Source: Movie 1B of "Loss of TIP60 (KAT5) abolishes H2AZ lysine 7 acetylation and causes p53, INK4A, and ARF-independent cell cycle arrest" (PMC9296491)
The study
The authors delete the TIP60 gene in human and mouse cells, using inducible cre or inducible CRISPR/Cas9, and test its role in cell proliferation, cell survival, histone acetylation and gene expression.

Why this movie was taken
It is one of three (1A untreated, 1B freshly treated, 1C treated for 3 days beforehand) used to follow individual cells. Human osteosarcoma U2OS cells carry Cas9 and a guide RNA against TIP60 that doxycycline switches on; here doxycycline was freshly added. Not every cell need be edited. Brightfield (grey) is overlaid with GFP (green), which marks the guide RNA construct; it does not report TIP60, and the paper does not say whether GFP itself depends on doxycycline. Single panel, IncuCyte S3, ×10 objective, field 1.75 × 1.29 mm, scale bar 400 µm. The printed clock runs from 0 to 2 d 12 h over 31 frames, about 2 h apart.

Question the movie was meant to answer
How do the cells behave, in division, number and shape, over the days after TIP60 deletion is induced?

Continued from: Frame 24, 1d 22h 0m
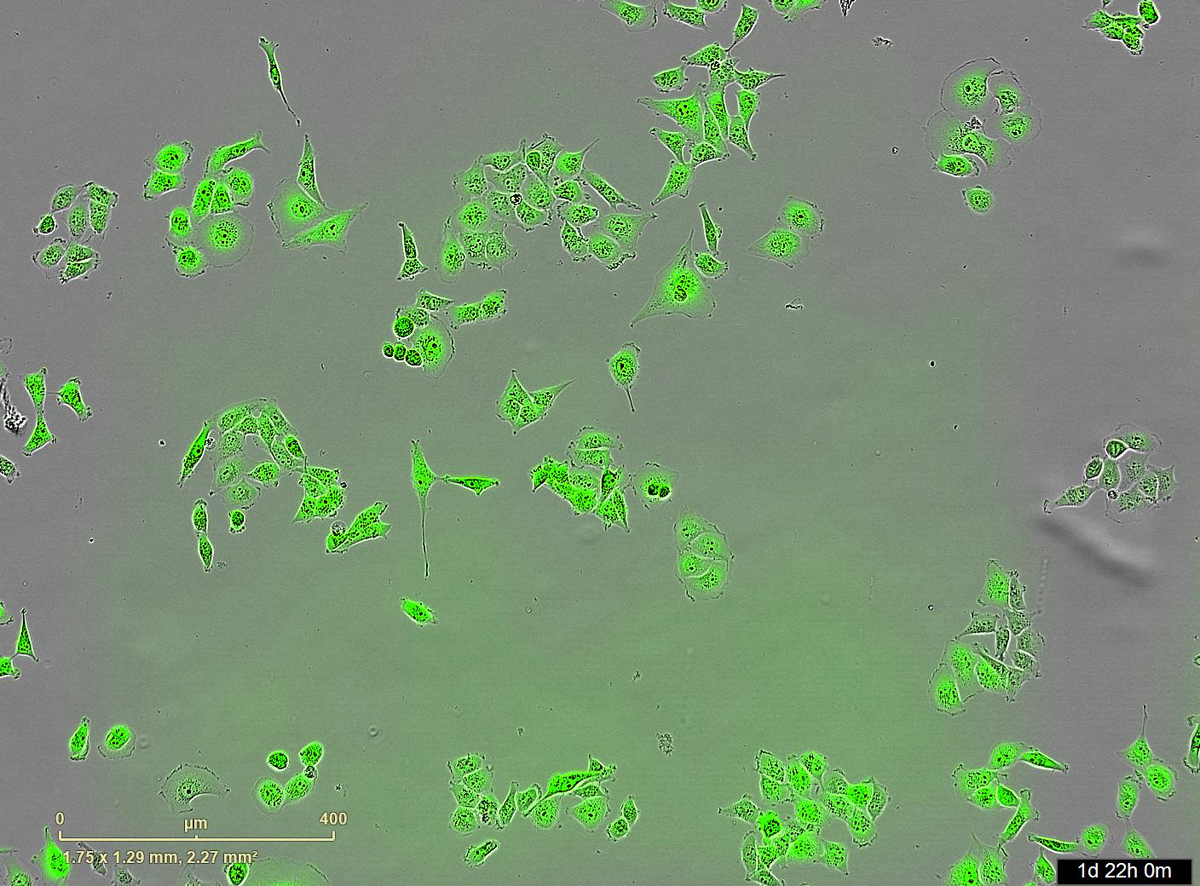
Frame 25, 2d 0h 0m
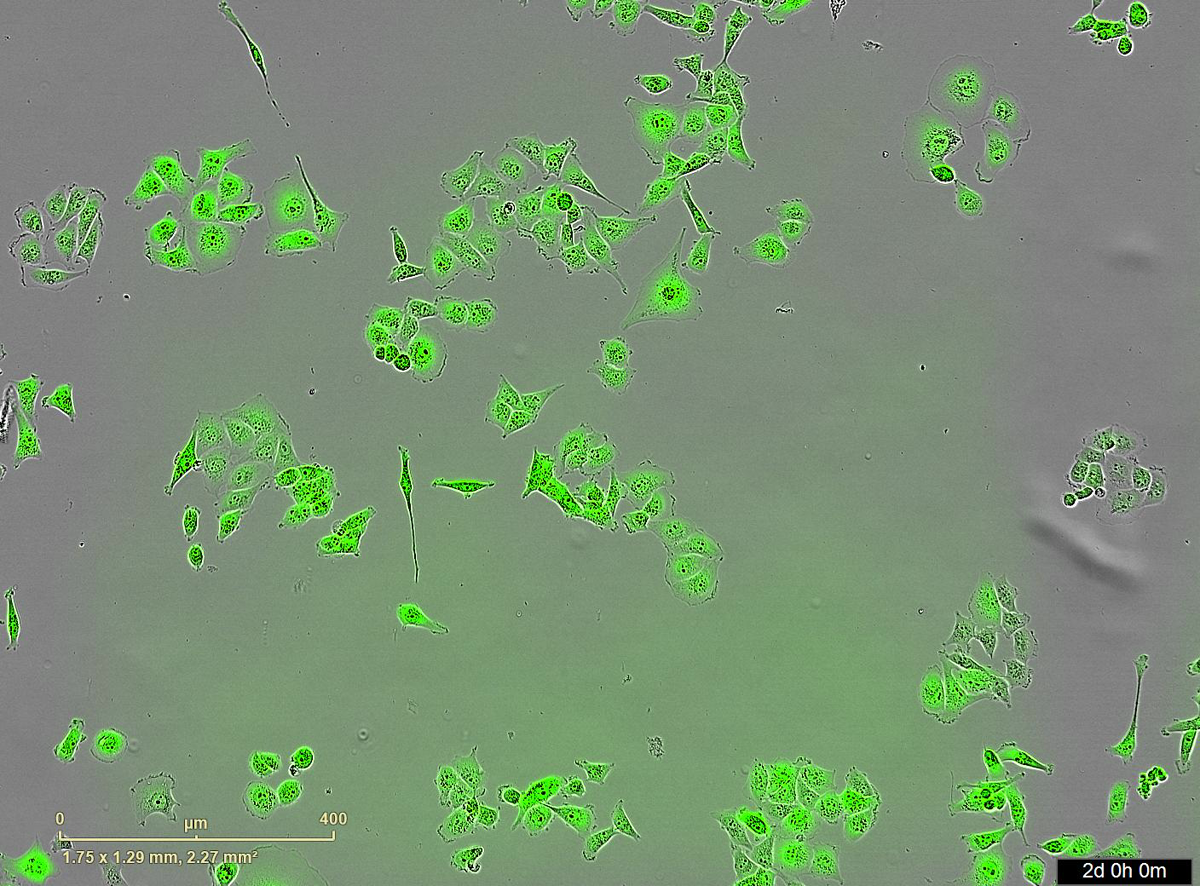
The cells are still dividing at 48 h, and a clear majority of mitoses finish normally. The lone tailed cell right of centre becomes two spread daughters within 2 h. The broad cell that had rounded beside the small round trio is now two flat cells, so it was indeed in mitosis. The dark doublet lying over a flat cell near the central patch also resolves into two small spread cells next to it. A newly rounded cell in the upper-central patch is probably entering mitosis.

The small trio stays compact, its oldest members now round for about 10 h. Neighbours re-spread on the same surface, so the problem lies in these cells; TIP60 loss is one candidate. A many-lobed cluster at lower right and small round bodies on the right-hand group could be blebbing, dying cells, but similar clusters re-spread earlier. Very broad cells persist at upper right, perhaps growing without dividing. GFP cannot show whether any of these are edited.

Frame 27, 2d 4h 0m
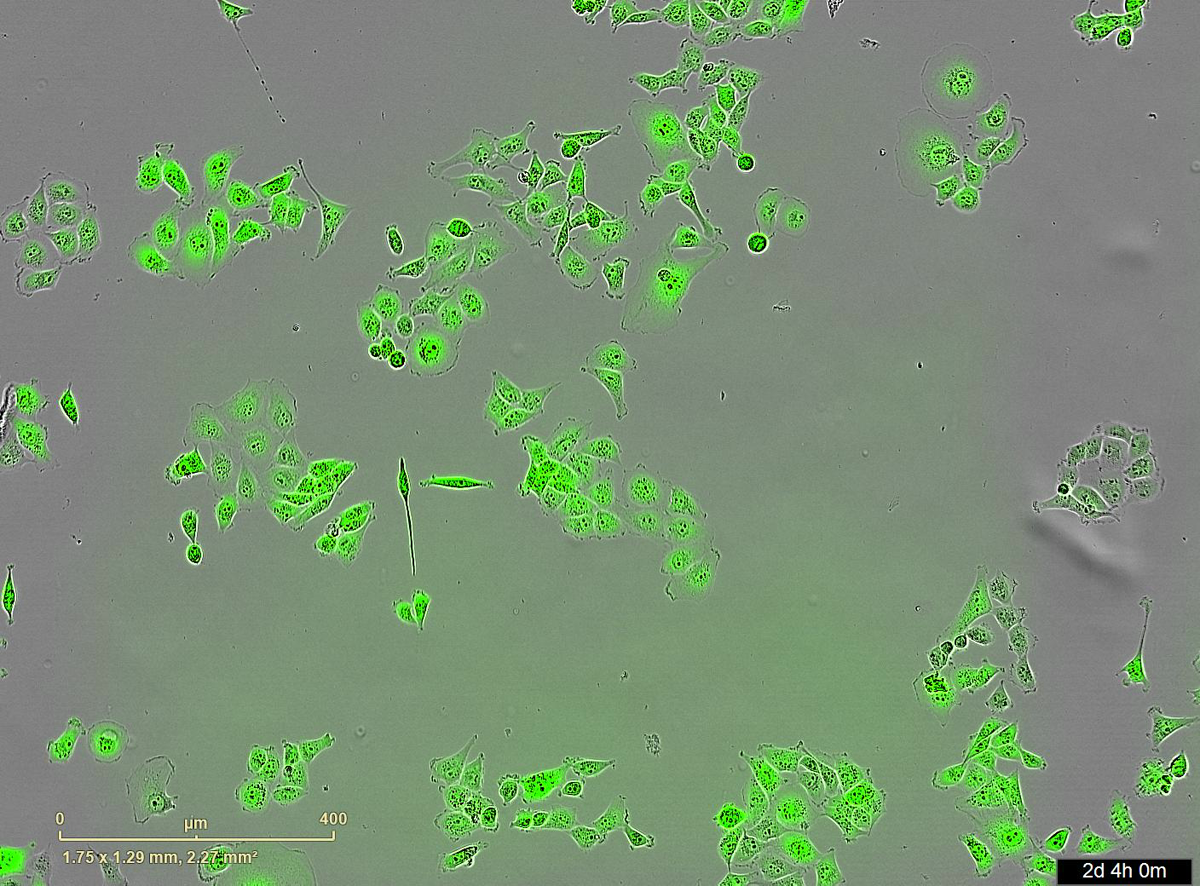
Most of the population is still cycling at 52 h. The tailed cell in the open space below the centre rounds by 50 h and is a touching pair of daughters by 52 h. A broad cell beside the upper-left group gives way, probably by division, to two narrow neighbours with a straight shared border, so a broad cell is not necessarily an arrested one. Near the upper-central patch, two newly rounded cells have a dark central band, consistent with chromosomes aligned at metaphase. The small round bodies on the right-hand group spread by 50 h, so they were daughters rather than blebs.

A minority is diverging. The small trio is still compact, its oldest members round for about 14 h. The lobed cell at lower right puts out a flat, ruffled base within 2 h yet keeps dark lobes on top at 52 h; it is evidently alive, and an abnormal division, lasting blebs or adhering fragments could explain the lobes. At upper right, the two huge, thin cells stay undivided while their smaller neighbours multiply, now about 36 h after their apparent birth as sisters, as if growth continued without division. Patchy TIP60 loss could explain this, but ordinary U2OS variation or other stress could too.

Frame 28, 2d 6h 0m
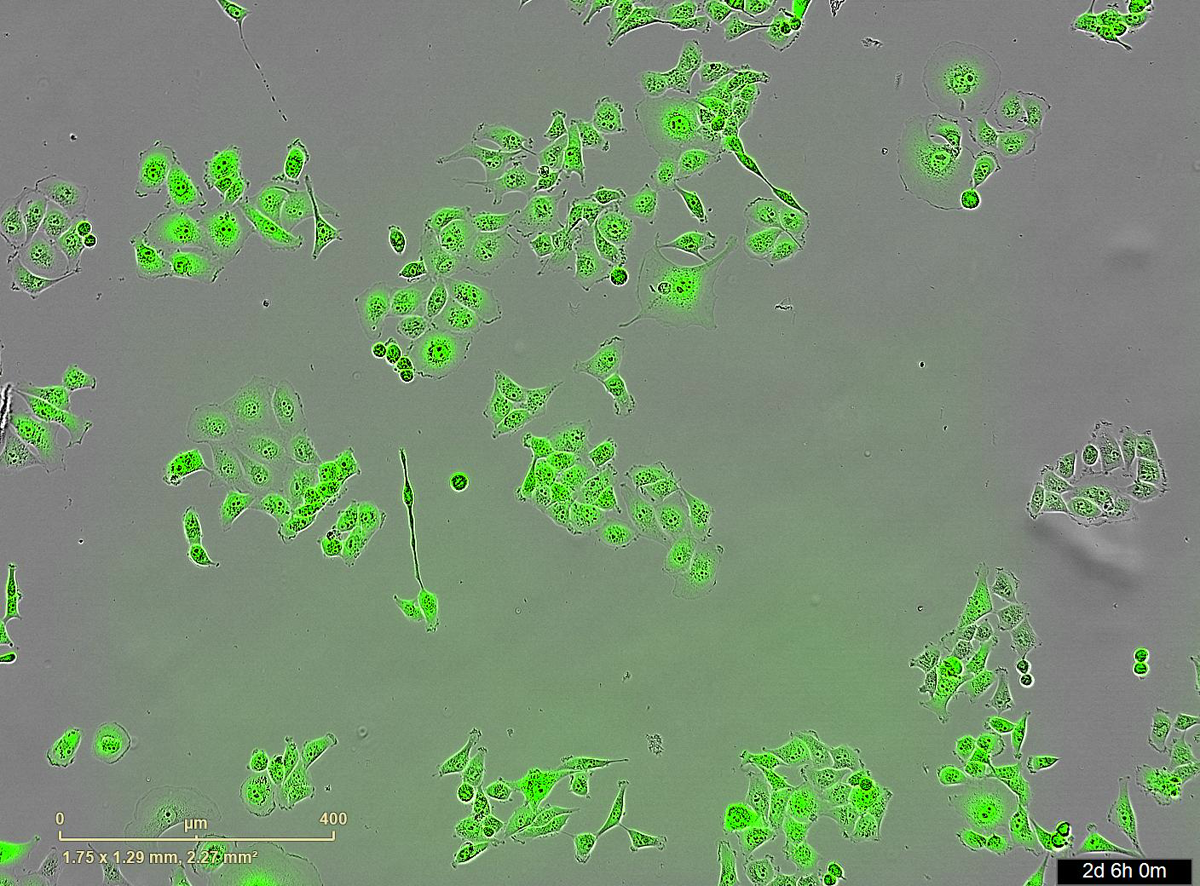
The cells are still cycling at 54 h, and the mitotic machinery still completes chromosome separation. Both cells with a dark metaphase-like band near the upper-central patch have now given spread daughters, so neither was held at the spindle checkpoint. The horizontal spindle-shaped cell near the centre has let go of its long attachments and rounded, with a dark band that suggests aligned chromosomes. The isolated tailed cell at far right has become a tight doublet within 2 h.

The small round trio is now a row of four, apparently because its largest member split in two. This favours poorly attached cells that still divide, though fragmentation of a dying cell is possible. The lobed cell at lower right keeps its flat base, with the dark lobes still on it. The two giant upper-right cells remain undivided while a small neighbour rounds, probably for mitosis. Any effect of TIP60 loss therefore remains patchy, delayed or unseen here, and GFP cannot show which cells are edited.

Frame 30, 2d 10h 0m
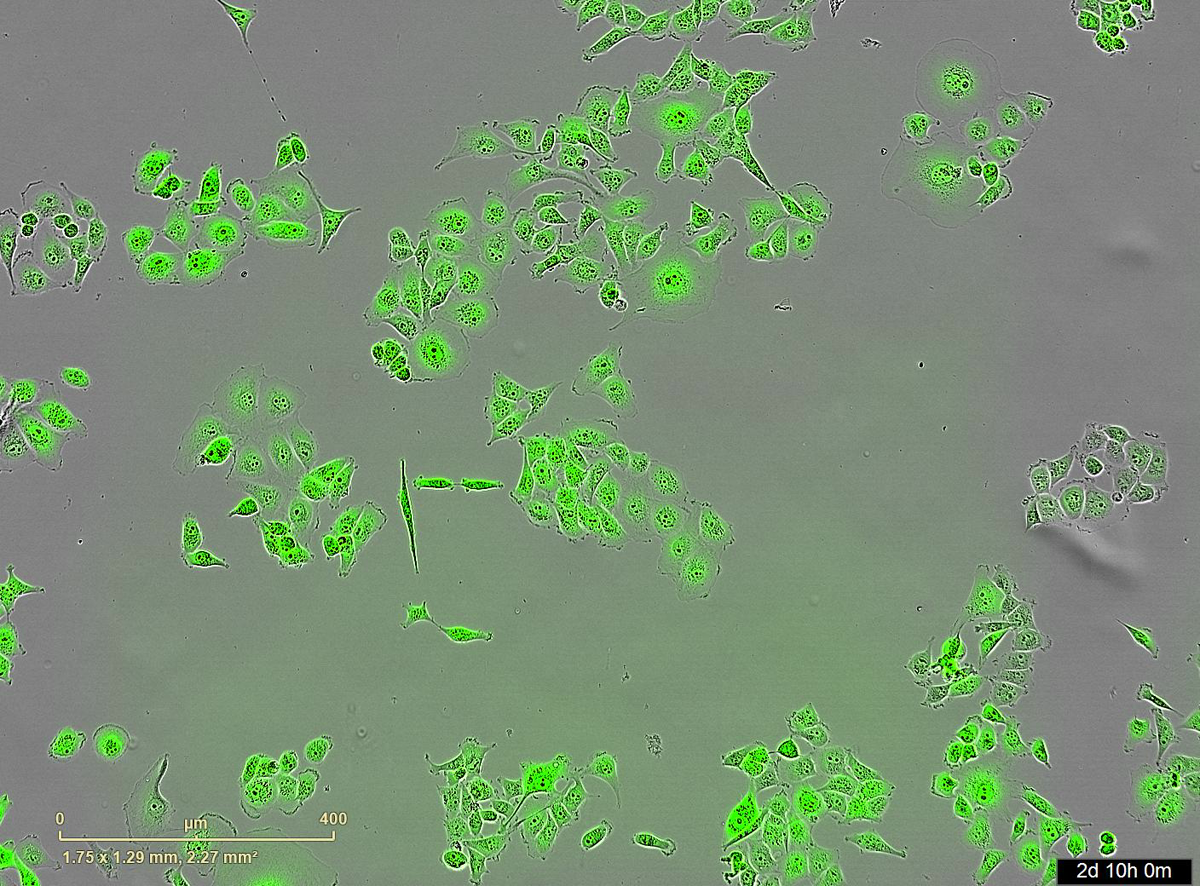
The cells are still dividing at 58 h, and cytokinesis follows the metaphase-like state promptly. The round cell near the centre, previously banded, elongates by 56 h and becomes two spindle-shaped daughters lined end to end by 58 h, still meeting at a narrow join that is probably the midbody. The upper-left tailed cell's upper neighbour is a rounded doublet at 56 h and two re-spreading cells at 58 h. Two tight doublets appear together in the far-left group, suggesting near-synchronous sister divisions.

The four small round cells now look flatter and less refractile, as if belatedly attaching; this weakens the earlier suspicion that they were dying. The lobed cell at lower right stays spread, now beside a second flat cell, with the dark lobes still attached. In the right-hand column above it, a swollen, round cell present at 54 h is still round at 58 h, with dark fragments across it; prolonged mitosis or death is possible. The two upper-right giants and the large formerly triangular cell stay undivided, the latter having drawn in its corners. Most cells evidently retain enough TIP60, or other function, to proliferate; GFP cannot tell which.

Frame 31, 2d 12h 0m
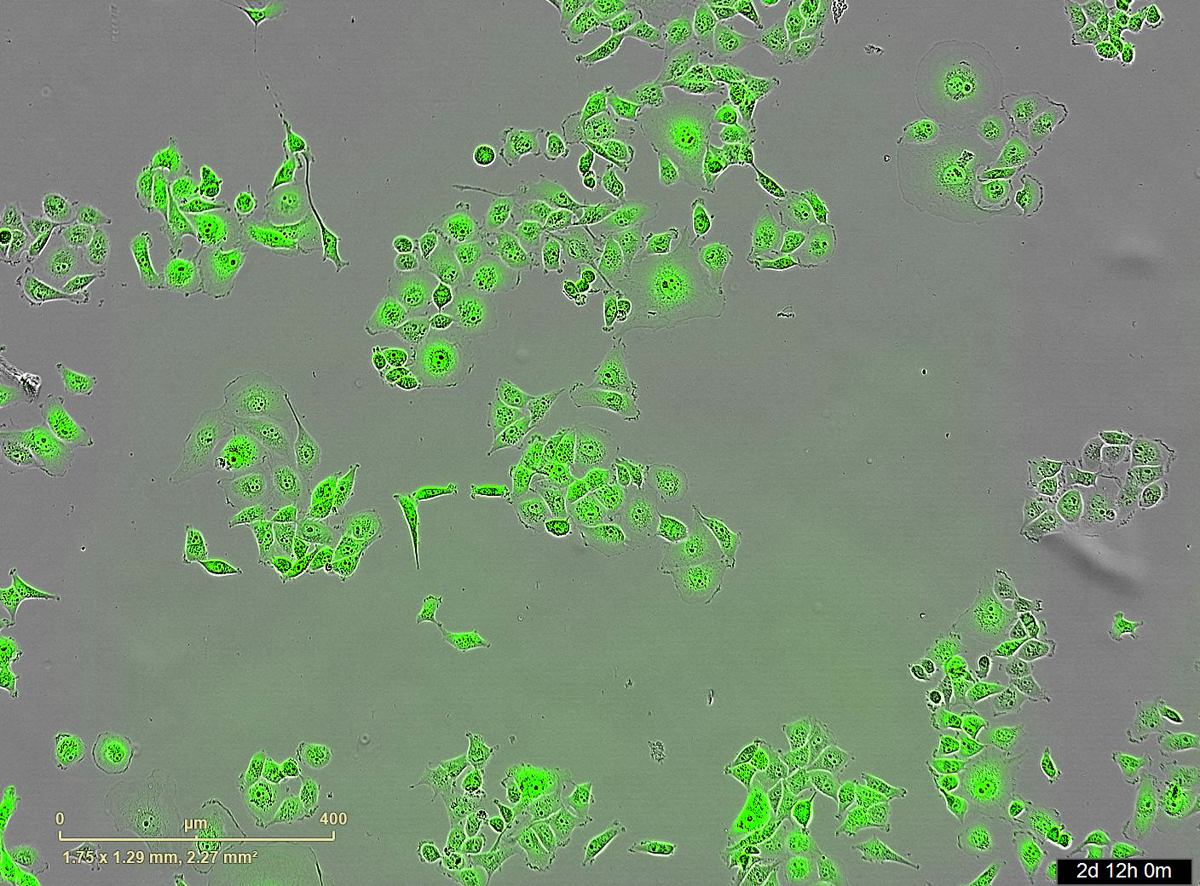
The cells are still proliferating at 60 h, the end of the movie, and they still complete division through to separation. The two end-to-end daughters near the centre have lost their narrow join and crawled apart, one touching the vertical spindle cell and the other the central patch, so abscission evidently succeeded. The tight doublets in the far-left group have re-spread within 2 h. Meanwhile an isolated cell left of the upper-central patch and one in the upper-left group are newly round, probably entering mitosis.

The four small cells stay compact but alive, which favours weak spreading over death. The upper-right giants remain undivided about 44 h after their apparent birth, and the lower one still carries the granular, probably dead remnant it has had for hours.

Over 60 h, about 45 cells have become roughly 350, close to three doublings at about 20 h each, without widespread death. Either TIP60 loss is incomplete, or its consequences take longer than these few divisions to appear; cells induced days earlier would separate these possibilities better.

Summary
TIP60 acetylates histones as part of a chromatin complex. Doxycycline switches on its guide RNA, but function should fade only after Cas9 cuts both alleles and existing protein and acetyl marks decline.

At 0 h, about 45 U2OS cells are sparse and mostly round, consistent with recent plating. They flatten and crawl within hours, and the first divisions appear by 4–8 h. By 24 h, single cells have become pairs and small groups. Mitotic cells round up, split and usually re-spread within a few hours, with sisters often dividing close together; one cell splits three ways at 22–24 h. This cycle continues through 42 h and 52 h, when metaphase-like cells go on to divide by 54 h. Daughters born near the centre at 58 h separate by 60 h.

A minority departs from this pattern. Some cells become very broad and stop dividing, conspicuous from about 42 h although their last division was earlier: one has stayed single since 0 h and two since about 16 h. A few others stay small and compact from 38 h. Most cells probably retain enough TIP60, or are unedited. Widespread death never appears.

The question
During the first 60 h after induction, most cells keep dividing: about 45 become roughly 350, near three doublings (compare 0 h, 24 h, 42 h and 60 h), and most keep ordinary angular or spindle shapes. A few are giant and flat by 52–60 h, without visible division. Isolated remnants suggest occasional death.

The movie answers the question partly. Induction does not stop the population promptly. Between 24 and 60 h the area covered by cells grows about 3-fold here, against roughly 3.2- to 3.7-fold in the untreated movie 1A and only 1.6- to 2-fold in cells pretreated for 3 days (1C). That makes the fresh culture closer to untreated, perhaps slightly slower. Each condition is one field, and area mixes cell number with cell size. In 1C giant, flat cells are common, so the main effect apparently comes later than this movie. GFP is also bright in untreated cells, so it does not depend on doxycycline and cannot identify TIP60-null ones; protein loss is not measured.

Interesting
1. Giant, thin cells sit among small, dividing neighbours, most clearly at upper right at 52 and 60 h. Those two are apparently sisters born at 16 h that never divide again, while close kin divide at 34–36 h. Growth may continue without division through arrest, endoreduplication or failed cytokinesis. They resemble the giants of the pretreated movie, but a few broad cells arise untreated, and the large triangular cell here has not divided since 0 h, before much protein could be lost. I am confident of the shape and lack of division, not of a link to TIP60. Lineage tracking with a DNA-content reporter, then TIP60 staining and genotyping, would test it.

2. A few small cells beside the left-central patch stay compact from 38 h, go from two to three by 46 h and four by 54 h, and survive to 60 h. Weak adhesion in cells that still divide is plausible; confidence is moderate to low. Focal-adhesion imaging and a caspase dye would separate poor attachment from slow death.

3. Sisters often round up together, as at upper left at 16 h, suggesting inherited cell-cycle timing, perhaps including shared TIP60 protein. I am fairly confident of the synchrony, less of its cause. Comparing sister and unrelated cycle times, with and without doxycycline, using endogenously tagged TIP60, would test this.

